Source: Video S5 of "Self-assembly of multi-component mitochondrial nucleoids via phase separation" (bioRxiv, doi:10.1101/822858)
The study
The authors ask how the mitochondrial genome and its main packaging protein, TFAM, are organised into nucleoids. They use purified TFAM, with or without mitochondrial DNA, in a test-tube system, and also image nucleoids in human cells.

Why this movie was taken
It is one of the assays of the material properties of droplets made from TFAM alone; there are no cells and no added DNA. The droplet was made at 25 µM TFAM, 150 mM NaCl, 20 mM Tris-HCl, pH 7.5, and imaged 30 minutes after mixing. Red is TFAM labelled with the dye DyLight594. In FRAP (fluorescence recovery after photobleaching), a spot about 1 µm across is bleached with 488 and 561 nm light and then followed. Single panel; frames 15 s apart; printed clock (min:s) from 00:00 to 09:45. Scale bar 1 µm. The exact bleach frame is not stated, and the thin green line at the right edge is not explained.

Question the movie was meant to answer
After a spot in the droplet is bleached, what happens to the TFAM fluorescence there over the filmed time?

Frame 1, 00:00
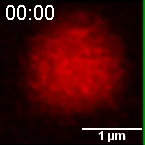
TFAM, the main packaging protein of mitochondrial DNA, has condensed here without any DNA into a dense, protein-rich body surrounded by dilute solution. From other work, TFAM carries two DNA-binding HMG boxes joined by a flexible linker, plus a disordered C-terminal tail, and in cells it bends and compacts the mitochondrial genome. With no DNA present, only TFAM-TFAM contacts can hold this droplet together, probably many weak, partly electrostatic ones among its charged, flexible regions.

The experiment asks how long those contacts last. Bleaching destroys the dye but should leave the protein in place, so signal returns only if unbleached TFAM moves in from the rest of the droplet or from solution. Fast return would mean short-lived contacts and a fluid interior; slow or partial return would mean a viscous, gel-like or aged one.

For now the droplet appears intact and unbleached: labelled TFAM fills a roughly round body about 1.6 to 1.7 µm across, brightest through the middle, with no central hole. The mottling may be noise in a dim image rather than real internal structure. A 1 µm bleach would remove much of this small droplet's labelled pool, so even freely mixing TFAM might not restore full brightness.

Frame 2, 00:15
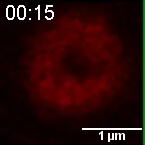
The bleach fell between these two frames, and TFAM in the middle of the droplet has lost most of its fluorescence: the very centre keeps only about a tenth of its starting signal. The surrounding ring still glows and the droplet's outline is about the same, so the protein is probably still there with its dye destroyed, rather than a real cavity having opened.

The darkest core looks only about 0.5 µm across, but TFAM was brightest there to begin with. Compared with the starting image, the strongly bleached zone is about 0.8 to 0.9 µm wide, close to the nominal 1 µm spot. It grades into a ring that is itself dimmer than before, and even the rim keeps only about three quarters of its signal. Stray bleaching light probably reached it, though some bleached and unbleached TFAM may also have swapped places before this frame. Either way, the droplet has lost about half of its labelled signal in this plane, as anticipated, so recovery should be judged against the dimmed ring rather than the starting brightness.

TFAM has not evened out across the droplet yet, but the unknown delay since bleaching means this one frame cannot set its mobility.

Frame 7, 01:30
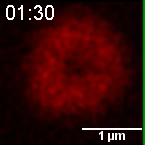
TFAM is moving within the droplet, but slowly. The sharp dark centre becomes a shallower dip already by 00:30: the core rises from about half to about 70% of the ring's brightness, then holds near that level through 01:30 apart from flicker. A dim centre remains. So at least some TFAM-TFAM contacts probably break and re-form within tens of seconds, whereas a freely diffusing protein would cross this distance in milliseconds. That fits a very viscous interior, although a less mobile fraction is also possible. Because the early step fits into one 15-second interval, dye returning from a reversible dark state could also account for part of it.

The surrounding ring brightens steadily too, which inward mixing within this plane cannot explain, since it would dim the ring. Unbleached TFAM probably joins from solution or from droplet layers above and below; dark-state recovery could add to it, while the unchanged outline and edge since 00:15 give no sign of a focus shift. The ring is therefore not the fixed reference I suggested earlier: the telling measure is the core-to-ring contrast, which has fallen but not vanished.

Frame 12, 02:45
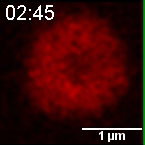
TFAM keeps exchanging, but the gain is now gradual. Between 01:30 and 02:45 the core brightens by about a quarter and the ring by somewhat less, so a shallow central dip persists. Its darkest specks change place from frame to frame, so they are probably noise, while the broader dim centre stays put and likely marks the bleached protein that has not yet fully mixed.

This supports a very viscous interior more than a solid one: a frozen network would have kept the hole sharp. The slow later phase could mean that TFAM molecules held by several contacts at once take longer to let go, or simply that the gradient driving net mixing has become small. These frames cannot separate the two.

The parallel rise in the ring still points to labelled TFAM arriving from outside this plane. The droplet lost about half of its signal at the bleach and is now back to nearly 90% of the start, which redistribution within the plane could not achieve. Its diameter and edge are unchanged, so a focus shift is an unlikely source of the gain.

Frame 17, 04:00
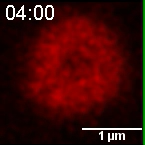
TFAM shows no clear further mixing over these 75 seconds. The bleached centre stays dimmer than the ring throughout, and its apparent sharpening at 03:45, softer again by 04:00, is within the frame-to-frame flicker, so I would not read it as TFAM leaving the core. The ring gains only about 5%, well below its earlier pace, and droplet size holds, so labelled TFAM is arriving slowly at most and the droplet is not dissolving.

This near-stall weakens my earlier idea that recovery slowed only because the gradient had become small. In a uniform fluid, mixing fast enough to soften the hole within the first half-minute should have erased most of the remaining dip by now. More likely, some TFAM exchanges readily while another fraction, perhaps held by several contacts at once, rearranges over many minutes. Alternatively, part of the early rise was dye recovering from a dark state, and all the TFAM moves more slowly than I inferred.

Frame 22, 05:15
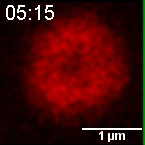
TFAM in the bleached core still has not fully mixed with the rest of the droplet five minutes after the bleach. The centre stays dimmer than its surroundings, fainter at 04:15 and deeper again at 04:30, which is flicker rather than protein moving in and out. Because the core was the brightest region before bleaching, this dip most likely marks leftover bleached TFAM, not a thinner part of the droplet.

The whole droplet is brightening again. By 05:15 the core has gained about a fifth since 04:00 and the ring about 15%, and the ring now exceeds its own starting brightness. Replacing bleached molecules one for one could restore that level but not pass it. With the outline unchanged, labelled TFAM is probably accumulating, making the droplet denser; a slow drift in illumination or detection is the main rival.

Core and ring gain similar amounts, so the new signal does not seem confined to the surface, although light from neighbouring layers could blur the difference. Such filling makes the dip shallower in relative terms without any inward mixing, so TFAM-TFAM contacts may be rearranging even more slowly than the fading dip suggests.

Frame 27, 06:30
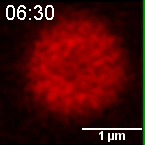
TFAM is probably still exchanging, very slowly, and the bleached core now stands out less from the rest of the droplet. The dip stays recognisable from 05:30 to 06:15, varying in depth, and is shallow at 06:30. Taken together, these frames put the core at roughly 84% of the ring, up from about 79% around 05:15: a small advance, not an evened-out core.

The whole droplet is again brighter, core included, without obvious growth, and the ring is now some 15 to 20% above its starting level. Swapping bleached for labelled TFAM cannot by itself do that, so net loading with labelled protein, or instrumental drift, must contribute. Because core and ring gain similar absolute amounts, much of the fading contrast may come from labelled TFAM added throughout, diluting the bleached pool, rather than from TFAM crossing from the ring.

If TFAM needs minutes to cross roughly half a micrometre, its diffusion coefficient would be around 10⁻⁴ µm²/s, several hundred thousand times slower than a typical free protein. The persistent dip suggests that this is an upper limit for the slow component. Such slowness fits TFAM held by many contacts that keep breaking and re-forming.

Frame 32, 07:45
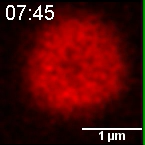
TFAM is still exchanging slowly, but the bleached core has not evened out. A dim centre is plain at 06:45 and 07:00; from 07:15 the dip is shallower and patchier, yet still recognisable at 07:45. Averaged over the last few frames the core is at about 87% of the ring, slightly up on 06:30, so the slow approach continues beneath the flicker.

The larger change is in the droplet as a whole: by 07:30 to 07:45 core and periphery are both over a tenth brighter than around 06:30, with no clear growth. The ring is about 30% above its starting level, while the core has regained about four fifths of its own. Mixing within this plane only redistributes labelled TFAM, and swapping with bleached molecules cannot lift the ring this far, so labelled TFAM is probably still being added, unless detection has drifted.

If only the surface were taking up protein over a locked interior, the core should lag increasingly behind. Its rise alongside the periphery instead favours TFAM entering or rearranging throughout the droplet over minutes, although out-of-focus light from neighbouring layers could mimic some of this.

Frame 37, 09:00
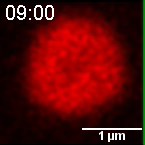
TFAM still has not fully mixed across the droplet almost nine minutes after the bleach. The core remains dimmer than its surroundings from 08:00 to 08:45, and although the dip is shallow at 09:00, one frame is within the flicker, so I would not call it filled. On average the core stays near 87% of the ring, no clear advance on 07:45.

The droplet as a whole is over a tenth brighter than at 07:45, core and periphery alike, without clear growth, and the ring now stands more than 40% above its starting brightness. That is more than exchange of bleached for labelled TFAM can give, so it fits net loading of an increasingly dense droplet, with drift in illumination or detection as the rival. The surrounding solution looks dark, but its large volume could still supply labelled molecules.

The core is back to about nine tenths of its own starting value, yet this overstates mixing, because the ring rose at the same time. Slow entry from the surface into a viscous interior could produce the parallel rise, as could entry throughout. Contacts that rearrange over many minutes still fit best, but a less mobile TFAM fraction cannot be excluded.

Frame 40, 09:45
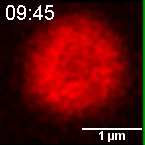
TFAM ends the movie only partly mixed. More than nine minutes after the bleach, the core is back to about 95% of its own starting brightness yet stays about a tenth dimmer than its surroundings, where it began some 40% brighter. That shallow dip persists from 09:15 to 09:45 while its dark specks shift between frames, so the specks are probably noise and the broader deficit is real. The droplet keeps its size and rounded form, and any brightness gain since 09:00 is slight.

Overall, the core softened early, within about 15 seconds, and then gained slowly as the whole droplet brightened, the ring ending near 1.5 times its starting level. This fits a very viscous TFAM condensate whose contacts rearrange over many minutes, possibly with a less mobile fraction, and which probably goes on taking up labelled TFAM. About 10⁻⁴ µm²/s remains a rough upper limit for the slow component, since faster diffusion would have evened out more of the dip by now.

Since no DNA is present, TFAM-TFAM contacts alone can produce this slowness. In nucleoids, such contacts might help hold the packaged genome together, but this movie does not test that.

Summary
TFAM, with no DNA present, holds itself in a dense, rounded droplet about 1.6 to 1.7 µm across, so TFAM-TFAM contacts must suffice. At 00:00 labelled TFAM is brightest through the middle. By 00:15 bleaching has destroyed most of the dye in the core and about half of the droplet's signal in this plane, while the outline persists. The sharp hole softens by 00:30 to a shallower dip. The droplet then brightens throughout, slowing around 02:45 to 04:00 and continuing to the end without growth. The ring passes its starting brightness by about 05:00 and ends near 1.5 times it; the core still lags slightly at 09:45.

Contacts that break and re-form over many minutes fit this best, making the interior very viscous, possibly with a less mobile fraction. One-for-one replacement of bleached protein cannot push the ring above its start, so labelled TFAM probably accumulates, or illumination or detection drifts. A steady diameter and edge from 00:15 argue against a focus shift as the source of the later rise.

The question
TFAM fluorescence in the bleached spot returns slowly and, relative to its surroundings, incompletely. The core falls to about a fifth of its start at 00:15, reaches about a third by 01:00, three fifths by 05:15, four fifths by 07:45 and 95% by 09:45. That raw value overstates mixing because the whole droplet brightened. Core-to-ring brightness was about 1.4 before bleaching, 0.5 just after, 0.7 by 00:30 and 0.9 at the end, so by this measure it regains only about 60% of its starting value.

The movie answers the question partly. Slow return over minutes is clear, but the true mobile fraction and half-time are not, because this is one small, noisy droplet with much of its pool bleached, no unbleached reference and a rising baseline.

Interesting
1. The droplet ends brighter than before bleaching. TFAM may still be joining from solution 40 minutes after mixing, densifying the droplet. The authors' TFAM-mtDNA droplet (Video S6) behaves alike: TFAM far from its bleach spot brightens about 1.4-fold by 09:45 while the DNA signal there falls slightly, so recovery from bleaching is not needed for the rise. Confidence is moderate that the rise is not specific to bleaching, low for its cause, since drift in the TFAM channel would affect both movies. Unbleached neighbours in z-stacks, a constant-brightness bead, then TFAM carrying a second dye would test this.

2. TFAM recovery has a quick early step, complete within one frame interval, and a slow later one; a single diffusion rate does not fit both. Two mobility classes could coexist, as modelled for condensates with an internal network (PMC13645380), or dye may have left a dark state early. Confidence is moderate for the pattern, low for the cause. Bleaching whole droplets, varying spot size, and comparing droplet ages and tail-deleted TFAM would help.

3. The dim centre stays central for over nine minutes, and core and ring gain similar amounts. This suggests little internal flow, and that added labelled TFAM dilutes the bleached pool as much as mixing erases it. Confidence is moderate for the persistence, low for the route. Half-droplet bleaching, which tests for preferential internal mixing (PMC9758202), would show which side refills first.

